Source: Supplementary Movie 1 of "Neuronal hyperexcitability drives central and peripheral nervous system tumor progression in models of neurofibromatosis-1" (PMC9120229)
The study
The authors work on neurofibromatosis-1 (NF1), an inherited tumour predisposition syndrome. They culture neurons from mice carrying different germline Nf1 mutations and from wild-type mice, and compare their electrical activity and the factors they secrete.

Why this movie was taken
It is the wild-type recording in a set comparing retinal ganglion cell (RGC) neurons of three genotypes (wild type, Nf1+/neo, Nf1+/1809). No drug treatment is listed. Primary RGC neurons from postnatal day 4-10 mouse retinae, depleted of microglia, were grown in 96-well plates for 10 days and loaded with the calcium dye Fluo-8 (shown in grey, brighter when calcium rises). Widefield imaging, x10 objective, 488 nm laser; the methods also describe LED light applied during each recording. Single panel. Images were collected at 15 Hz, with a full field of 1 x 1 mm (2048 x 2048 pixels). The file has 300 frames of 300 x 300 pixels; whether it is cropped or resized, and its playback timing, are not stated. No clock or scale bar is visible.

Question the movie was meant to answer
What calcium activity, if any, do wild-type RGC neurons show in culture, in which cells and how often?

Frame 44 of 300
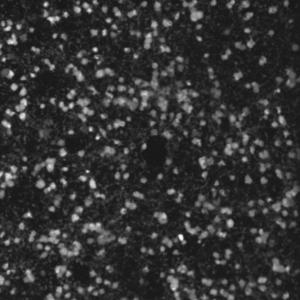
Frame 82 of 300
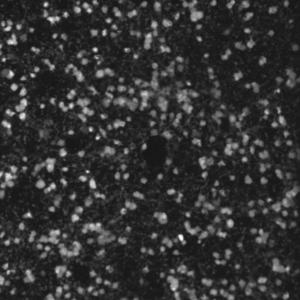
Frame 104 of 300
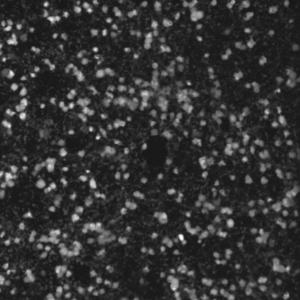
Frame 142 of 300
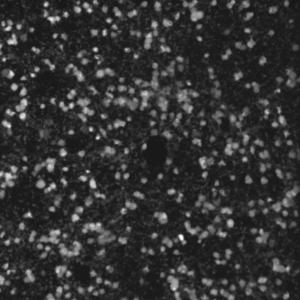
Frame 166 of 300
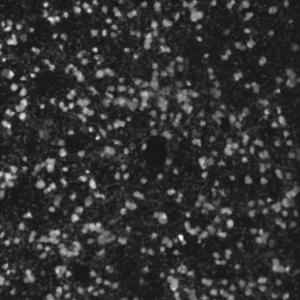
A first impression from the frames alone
Two outside neurons seem to fire during the main group's rests, one at a near-constant delay. Frames, from the timings in the notes at 15 Hz: the main group rises at about 0.2, 4.4, 8.4, 11.7, 16.0 and 19.7 s. The slow cell below the gap begins transients at about 2.3, 6.5 and just before 11 s. That is roughly 2.1, 2.1 and 2.5 s after the preceding group rise, near the middle of the cycle. The cell far above the gap fires at about 2.0, 5.5 and 9.5 s, also in the rests. The notes treated these cells as independent. Inference: they may be in antiphase with the ensemble, through inhibition followed by rebound, slow excitation, or an amacrine cell whose own firing shapes the pause. Established knowledge: amacrine cells release GABA or glycine and can survive in retinal cultures. Caveat: the group is silent most of the time, so a few events would often fall in rests by chance.

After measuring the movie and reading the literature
Two neurons fire between group bursts, perhaps by chance
In a dish of normal mouse retinal neurons, eleven cells light up together about every 58 frames and two others light up mostly in between, but with only five cycles recorded the movie cannot tell real alternation from unrelated cells with similar rhythms.

The tests that would settle this, many cycles and GABA-A/glycine block, cannot be run on this file, and the tests that could be run mostly did not support a fixed relation.

Wild-type retinal neurons in this dish contain a synchronised ensemble of eleven cells (r 0.91-0.99) cycling every 50-65 frames. Two cells outside it were said to fire in its rests, one at a near-constant delay.

Both cells are real: large transients (33-40% dF/F) in a soma-sized spot, present without background subtraction, with no group signal around them. The timing is only partly right. The slow cell starts 29, 31, 35 and 44 frames after the group, 4 of 4 in rests, and has no clear fifth event. That is drift, not a lock. The far cell is nearly silent on plateaus (0.01 against 0.32 outside; 1 of 9 upstrokes scored inside). Five burst starts fall within 7 frames of the group's offset, but only 5 of all 8 onsets do, and all 8 together are not aligned (P 0.12-0.18).

Circular shifts give P 0.10 (slow) and 0.017 (far; 0.15 after correction for nine outsiders). With shuffled intervals, 0 of 9 outsiders avoid plateaus beyond chance. In four other movies with ensembles, at most 1 of 63 cells does. Burst timing near offsets is slightly raised over five movies (9 of 76 independent units, nominal P 0.013), but mid-rest is similar (8 of 76), so it does not single out release at offset. The power is low: truly locked simulated cells were detected in 30% of runs. Independent cells with similar periods are the simplest account; release of the far cell from inhibition remains possible, at about one in five.

The stated seconds are probably wrong. At 15 Hz the group would fire about 15 times a minute; the paper plots about 1.5, with WT plateaus about 30 s apart. I infer 0.5-0.6 s per frame, making the '2 s' delay about 16-19 s, long for fast synaptic rebound.

The paper gives single-neuron rates and traces; no phase analysis was found. Microglia alone were depleted, so amacrine cells may be present, but none is identified. Out-of-phase ON/OFF ganglion-cell bursting is known in rd1 retina, and outsiders beside synchronised clusters in dissociated culture. What is left as new is one candidate cell in one culture; mechanism and cell type are untested.

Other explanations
1) FAR is held silent during the group burst (inhibition, depolarisation block) and released at its end. For: near-zero plateau signal, 5 selected burst starts at offset. Against: 5 of 8 onsets only, all-onset P 0.12-0.18, corrected P 0.15, no excess of avoiding cells elsewhere; no receptor block possible here. About 0.2.
2) Rebound or slow excitation gives SLOW a fixed delay. Against: 29-44 frame drift and missed fifth cycle; likely 16-19 s delay is very long for fast GABA or glycine rebound (inference). About 0.05.
3) An amacrine cell whose firing sets the group's pause. For: only microglia were depleted, so other retinal cells may remain. Against: no marker; SLOW's last event runs to the next group onset; the group still cycles after frame 239 without a clear SLOW event. About 0.03.
4) Optical or processing artefact. Largely excluded by annulus, raw-trace and footprint checks. About 0.02.
5) SLOW is glial: rise 6-11 frames overlaps the group's 9-10, so kinetics do not support it; an identity question, untested.

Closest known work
PMC3904909 (opened) is nearest for alternation: ON and OFF alpha RGCs in rd1 retina burst 180 degrees out of phase (stably in two of four pairs), attributed to AII amacrine cells. Same: retinal neurons alternating. Differs: intact degenerating retina, about 10 Hz, electrical, many cycles.
PMC6739638 (opened) is nearest for the dish: synchronised clusters beside individually active cells in human cerebral-organoid cultures; no antiphase passage found by search.
PMC11934222 (opened): a minority of anticorrelated cortical pairs in nonREM sleep; in vivo, 24 h recordings.
PMC12530179 (abstract only): antiphase ON/OFF RGC oscillations in Trpm1 knockout.
PMC9120229 (source, opened): same movie, no phase comparison found.
Left as new: at most one cell (FAR) possibly alternating with an ensemble in dissociated retinal culture, not established. The search covered nine queries of an open subset.

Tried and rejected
Unregistered activity map, dominated by drift edges (registered). Phase clustering alone: R 0.81 (SLOW) and 0.87 (FAR bursts) look high but similar periods give the same under shuffling. Hidden antiphase population in this movie: only 2 of 9 outsiders clearly negative. Movie 3's first ensemble mixed several; redone with all ensembles. Per-cell offset alignment in the other movies (for example 17 of 56 in Movie 3) counts synchronised cells repeatedly; one representative per correlated unit leaves 1 of 24 there and 9 of 76 overall. Simulated correlation thresholds in a check discarded, because the simulated event shape cannot reach r = -0.48. Slow kinetics as a sign of glia: rise times overlap. Not runnable here: longer recordings, receptor block, cell markers.

